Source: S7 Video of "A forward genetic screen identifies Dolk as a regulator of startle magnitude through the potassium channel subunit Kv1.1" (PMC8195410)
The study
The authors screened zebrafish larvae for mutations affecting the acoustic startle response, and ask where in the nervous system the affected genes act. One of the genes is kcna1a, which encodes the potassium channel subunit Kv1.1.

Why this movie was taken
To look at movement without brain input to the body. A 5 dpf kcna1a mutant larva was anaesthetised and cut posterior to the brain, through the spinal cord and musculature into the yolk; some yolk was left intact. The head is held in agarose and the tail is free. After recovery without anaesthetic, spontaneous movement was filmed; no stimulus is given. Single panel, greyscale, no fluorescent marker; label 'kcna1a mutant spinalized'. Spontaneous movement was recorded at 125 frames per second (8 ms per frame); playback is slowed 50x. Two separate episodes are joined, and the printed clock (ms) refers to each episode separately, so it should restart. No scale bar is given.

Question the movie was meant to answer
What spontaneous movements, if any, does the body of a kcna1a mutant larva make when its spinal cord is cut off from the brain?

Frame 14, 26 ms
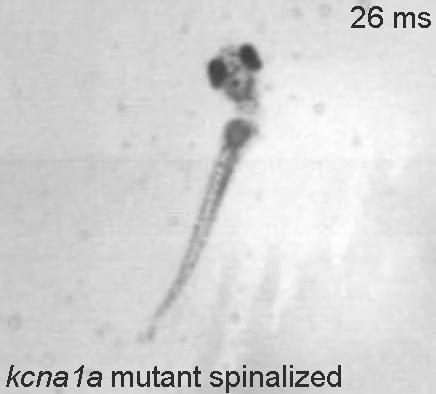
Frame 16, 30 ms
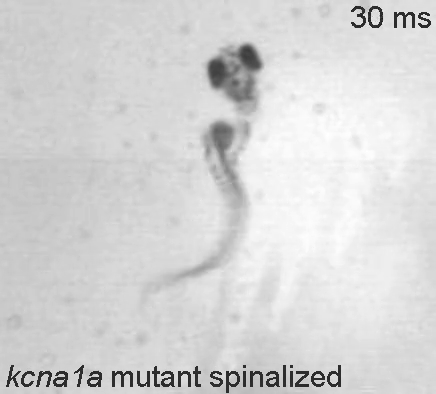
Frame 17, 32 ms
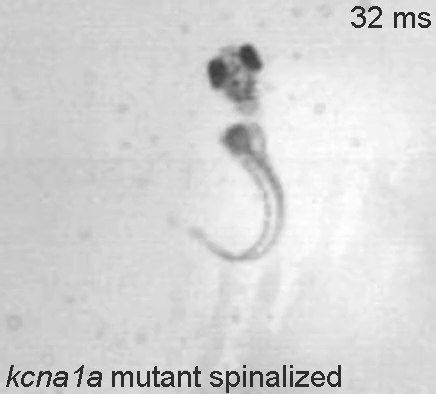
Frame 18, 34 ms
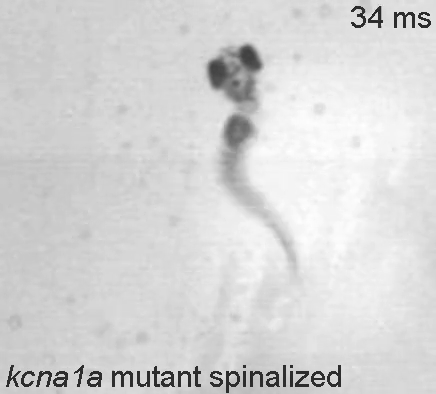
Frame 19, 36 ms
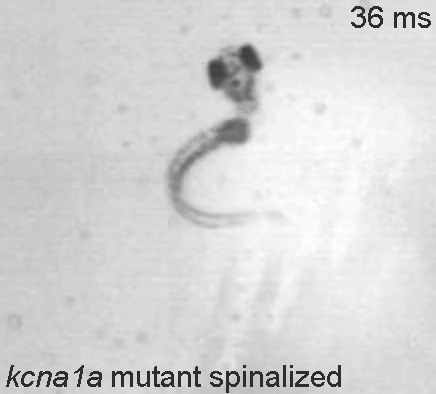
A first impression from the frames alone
The severed body starts, intensifies and stops organized bouts, including near-maximal C-bends, without the brain. The frames show two bouts starting from a nearly straight rest, with alternating weak beats, deep bends to both sides, weak beats again and rest, while the held head stays still. From established knowledge, bends this large in intact larvae normally follow descending escape commands, and Kv1 channels limit repetitive firing. I infer that the cord, motor axons or muscle behind the cut can produce this exaggerated movement. This fits kcna1a acting at least partly outside the brain. Orderly left-right alternation favours spinal circuits over independent hyperexcitable motor axons or muscle. No spinalized sibling is shown, so injury discharge and normal spinal activity remain open.

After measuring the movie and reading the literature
Brain-severed mutant fish bodies still thrash violently
In two filmed bouts of one fish larva lacking normal Kv1.1 potassium channels, the body cut off from the brain still made violent side-to-side bends, which is what the source paper itself reports and plots.

What cannot be tested here comes first: there is no movie of a cut sibling, no nerve recording and no cell-type rescue. This movie is one larva with two selected bouts.

Within that limit the description is right. In 2 of 2 bouts the body behind the cut starts near rest, beats weakly to alternate sides, bends almost double to one side and then the other, and returns through weak beats to rest. Deep bends reach -172/+177 degrees in one bout and -155/+132/-105 in the other, weak beats about 10-40 degrees, rest noise under 4. The eyes stay within half a pixel, and no frames are duplicated or shared. The rhythm after the thrash beats all 2000 frame shuffles in both bouts; before it, 3-5% of shuffles match.

Deep alternating bends also appear in uncut kcna1a mutants: spontaneously (S6) and after sound, even without Mauthner cells (S5; Fig 5). A wild-type startle has one C-bend, then ordinary swimming.

The interpretation is the paper's own. Fig 6E-F pictures a spinalized sibling making a small bend and this mutant making a C-bend; the text says exaggerated bouts are not seen in spinalized siblings. That largely answers the reader's reservation, but spinalized siblings have no column in Fig 6G-H. The exaggerated fraction is also higher in cut than in intact mutants, so injury or lost descending control may contribute, despite 30 minutes to 2 hours of recovery.

Alternation favours spinal circuits setting the pattern. Head-to-tail travel, which would strengthen this, has the right direction in 4 of 4 stretches but passes 5% in only 2, and one of three rest stretches passes too. Over-excitable motor axons are not excluded: Kv1.1 is on motor axons and in V2a cells, and Kv1.1-mutant mice have hyperexcitable nerve. Spinalized larvae were known to produce alternating output when driven by NMDA or light.

One correction matters for anyone measuring speed. The clock advances 2 ms per frame, but Methods say 125 fps. Weak beats every 4.7 frames mean about 106 Hz by the clock, about 26.5 Hz at 125 fps. The second fits published values near 21 Hz, and the deep-bend reversal then takes 16-24 ms, as in intact mutants (Fig 3L). I infer that S7's clock, and probably Fig 6F's scale, is about four times too short. S6's clock looks right, so the Methods' rate does not fit S6.

Overall: real, and already reported. The within-bout switch is a small, untested addition.

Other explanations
1. Injury discharge. Against: spinalized siblings reported not to thrash; 30 min-2 h recovery; intact mutants thrash. For: exaggerated fraction about 62% in cut versus about 23% in intact kcna1a (read from Fig 6H, p=0.0038). About 10% as main cause, about a third as a contributor.
2. Motor-axon or muscle hyperexcitability alone. Against: left-right alternation in 2 of 2 bouts. The head-to-tail delay points the same way but is weak. For: Kv1.1 on motor axons; hyperexcitable nerve in Kv1.1-mutant mice. About 15% alone; plausible as an amplifier.
3. Passive recoil. Against: weak beats precede the deep bends in 2 of 2 bouts, and later beats hold amplitude for several cycles. Under 5%.
4. Incomplete cut. A visible gap argues against it, but no histology is shown. About 5%.
5. Splice, duplicate or drift artefact. Excluded by a check. The clock error affects speed, not shape.

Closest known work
PMC8195410 (source, opened): the nearest; same animal, same result, same conclusion. Left over: only the within-bout order and the likely clock error.
PMC4183566 (opened at passages): spinalized larval zebrafish give episodic, alternating, head-to-tail motor output. Differs: fictive, NMDA-evoked, no Kv1.1 mutant, no exaggerated bends. It states spinalized preparations produced output only with NMDA, unlike the spontaneous movement here.
PMC7995545 (opened at passages): light-evoked bouts in spinalized larvae at about 21 Hz. Differs: fictive, stimulated, no mutant.
PMC7215777 (opened at passages): review of Kv1.1 loss making mouse peripheral nerve hyperexcitable. Differs: not spinalized fish.
PMC5659376 (abstract only): low-threshold K+ channels and Mauthner single spiking, a hindbrain role.

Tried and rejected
- Duplicated or reused frames, head or stage motion: rejected.
- Both bouts as one fixed sequence: only loosely alike, best correlation 0.48.
- Travelling wave as firm proof of spinal patterning: downgraded after the shuffle test; 2 of 4 stretches pass 5% and 1 of 3 rest stretches does too. Mid-body amplitudes in bout 1 are only 1-3 deg.
- Printed clock at face value: rejected as implausible (about 106 Hz). S6's clock, also 2 ms per frame, gives a plausible scoot of about 27 Hz (18 frames per cycle), so the mismatch appears specific to S7; the Methods' 125 fps does not fit S6.
- Automatic tail angle in S6's thrash was unreliable; judged by eye.
- My first report called the result well-controlled; withdrawn, because spinalized siblings are not plotted.

